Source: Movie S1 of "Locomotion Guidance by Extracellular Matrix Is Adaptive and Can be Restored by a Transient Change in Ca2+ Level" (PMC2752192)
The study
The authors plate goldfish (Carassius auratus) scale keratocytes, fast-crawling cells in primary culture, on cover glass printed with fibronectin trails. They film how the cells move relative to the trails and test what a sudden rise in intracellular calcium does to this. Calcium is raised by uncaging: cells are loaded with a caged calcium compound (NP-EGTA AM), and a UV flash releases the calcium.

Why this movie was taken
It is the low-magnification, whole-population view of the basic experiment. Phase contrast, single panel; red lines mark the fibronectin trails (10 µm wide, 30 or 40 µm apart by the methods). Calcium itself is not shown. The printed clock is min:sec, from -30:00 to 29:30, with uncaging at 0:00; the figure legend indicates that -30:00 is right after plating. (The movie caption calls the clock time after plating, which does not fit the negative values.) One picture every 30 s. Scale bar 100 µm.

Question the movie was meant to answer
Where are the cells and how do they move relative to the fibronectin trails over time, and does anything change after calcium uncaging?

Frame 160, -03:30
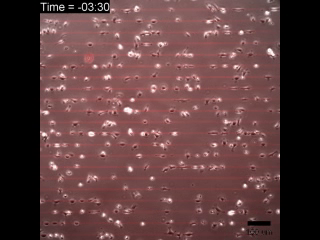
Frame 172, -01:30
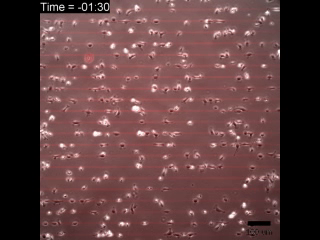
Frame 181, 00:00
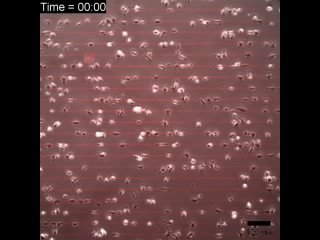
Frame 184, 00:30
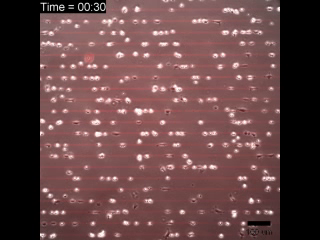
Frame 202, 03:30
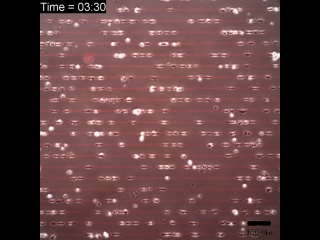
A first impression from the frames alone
Uncaging makes keratocytes contract in unison, but most of the tightening onto fibronectin comes during respreading. Frames: between 00:00 and 00:30 scattered, slanting cells become compact and phase-bright almost everywhere (bright centres 60% to 86% of bodies). The share of cell area near trails rises only from 73% to 77% at that point. It reaches 85% at about 03:00, once cells have lengthened along the ligand in near unison, and peaks near 86% at about 05:00 to 06:00. Inference: a calcium-triggered contraction erases lateral protrusions, and ligand-limited respreading then rebuilds the cells along the trail, so guidance may be reset in two steps. Known: calcium can drive myosin II contraction and adhesion turnover. Calcium is not shown here, and this movie has no flash-only control.

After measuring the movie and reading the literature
Calcium pulls many cells onto trails before respreading
When calcium is suddenly released, fish-skin cells contract within 30 seconds and, in the one population movie available, 22 of 38 cell bodies lying off the sticky trails are back on them by then, before the cells respread along the trails.

The decisive tests cannot be run on these files: labelled nuclei at 1-2 s, wide-field flash alone, and myosin inhibition. What follows is order of events in one population movie, with cause untested.

Before uncaging, goldfish keratocytes wander across and between fibronectin trails. At the first image after the flash nearly the whole field is compact and phase-bright: bright signal rises from 0.785 to 0.943 (seen). That half of the observation stands. The other half, that most tightening comes as cells respread, rests on cell area and holds only if the cut is made at 30 s.

Cell bodies tell another story. Of 38 lying off the trails, 22 were on one 30 s later, against 109 of 489 in earlier intervals, and afterwards 0-14%. Most captures are short moves, but 7 of 20 bodies starting beyond 3.5 px also arrived, against 18 of 233, and all 17 captures that could be followed stayed to about 3 min. Mean distance from the trail completed about 77% (54-100%) of its fall by 0:30. The trail rhythm peaks at 1:00, before cells elongate. Area share reaches 41% of its gain by 0:30 and 74% by 1:00.

Some measurements oppose this. Detecting only dark features shows no lasting early fall, though most of these vanish on rounding; 13 of 20 far bodies were not captured. Rounding could therefore shift apparent centres. In Fig 1E one cell has its body on the path at 1:15 but part of its lamella still outside, confined by 5:00, so both steps contribute.

The likely reading is that calcium makes the lamella retract, drawing many trail-touching cells onto the trail, and respreading lengthens them. Capture was 22 of 35 with trail contact and 0 of 3 without, too few to decide. In S4 one cell's off-trail contact shrinks by 83% in 90 s while on-trail contact doubles, but it was already heading there. Mock photolysis causes no contraction.

The paper plots the fast jump: Fig 1B, about 60% to 89% to 93%. It describes halt, detachment and selective rebinding when motility resumes; Fig 3A shows one cell halted for about 3 min, and Fig 5 draws no contraction step. Calcium-uncaging contraction on this timescale is known in fly epithelium. What remains new is modest: much of the return to the trail precedes respreading and resumed motility.

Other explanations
1. First reader: contraction clears protrusions, respreading does most of the tightening (about 20%). For: only 41% of area gain by 0:30; Fig 1E lamella still off the path at 1:15. Against: bodies jump first; 74% of area gain by 1:00, before elongation.
2. Paper's order: detach, integrin reactivation, selective rebinding as motility resumes (about 25% as main cause of re-centring; it may explain the later guided phase). For: active integrin, p-tyr and p-pax at 2-5 min. Against as first step: Fig 3A shows motility still halted for about 3 min after the flash (1 cell), whereas S1 bodies jump by 0:30. Fast rebinding within 30 s cannot be excluded.
3. Apparent centre shift on rounding (about 20% as main cause). For: phase contrast inverts, 15 of 22 captures start within 2.75 px, dark-only detection disagrees. Against: excess beyond 3.5 px (over 1.5 px, 5 um, of movement), footprint centroids 20 of 36 vs 110 of 459, 17 of 17 persist.
4. UV or heat (about 5%). Against: mock photolysis S3, Fig 2A and Fig 1I show no halt; these are single-cell tests on another illumination scale.
5. Splice, focus or stage shift (<3%): 201 of 226 bodies matched; on-trail cells left at only 2.5%.
Estimates overlap because causes can coexist.

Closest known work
Nearest: PMC2752192 (source, opened). Same movie; jump plotted in Fig 1B, halt and detachment described. Left as new: only the order within the jump, with bodies re-centred during the compact phase, before elongation and resumed motility.
PMC6893293 (opened by passages): NP-EGTA uncaging contracts fly epithelial cells to about half area in 1-2 min, fastest near 0.5 min, ROCK-dependent. Same trigger and timing; no crawling, no adhesive pattern.
PMC10165398 (opened by passages): partial adhesion loss triggers ROCK-dependent rounding, which drives further adhesion loss. Same kind of retraction; HeLa, no calcium pulse, no trail.
PMC7614879 (opened by passages): retraction fibres keep a memory of interphase shape. Same logic of anchoring; mitotic cells.
PMC7159923 (not opened, abstract): calcium influx drives focal adhesion disassembly.
PMC3086868 (not opened, abstract): low adhesion gives small round keratocytes.

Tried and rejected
Integer-peak trail fit replaced by a tilted comb fit; same order of events. Brightness as a marker of capture: dark-bodied 6 of 9, bright 16 of 29, no usable difference. Dark-only detection went against the reading or is uninformative, since most dark features vanish on rounding. Trail-contact test: 22 of 35 vs 0 of 3, too few. Mean approach of the >3.5 px group is 1.01 +/- 0.54 px, n = 20, weak alone. S4 as proof of recoil rejected: speed toward the trail hardly changed. Three keratocyte-calcium searches returned nothing closer; older closed-access work could not be read, so absence in print is not shown.

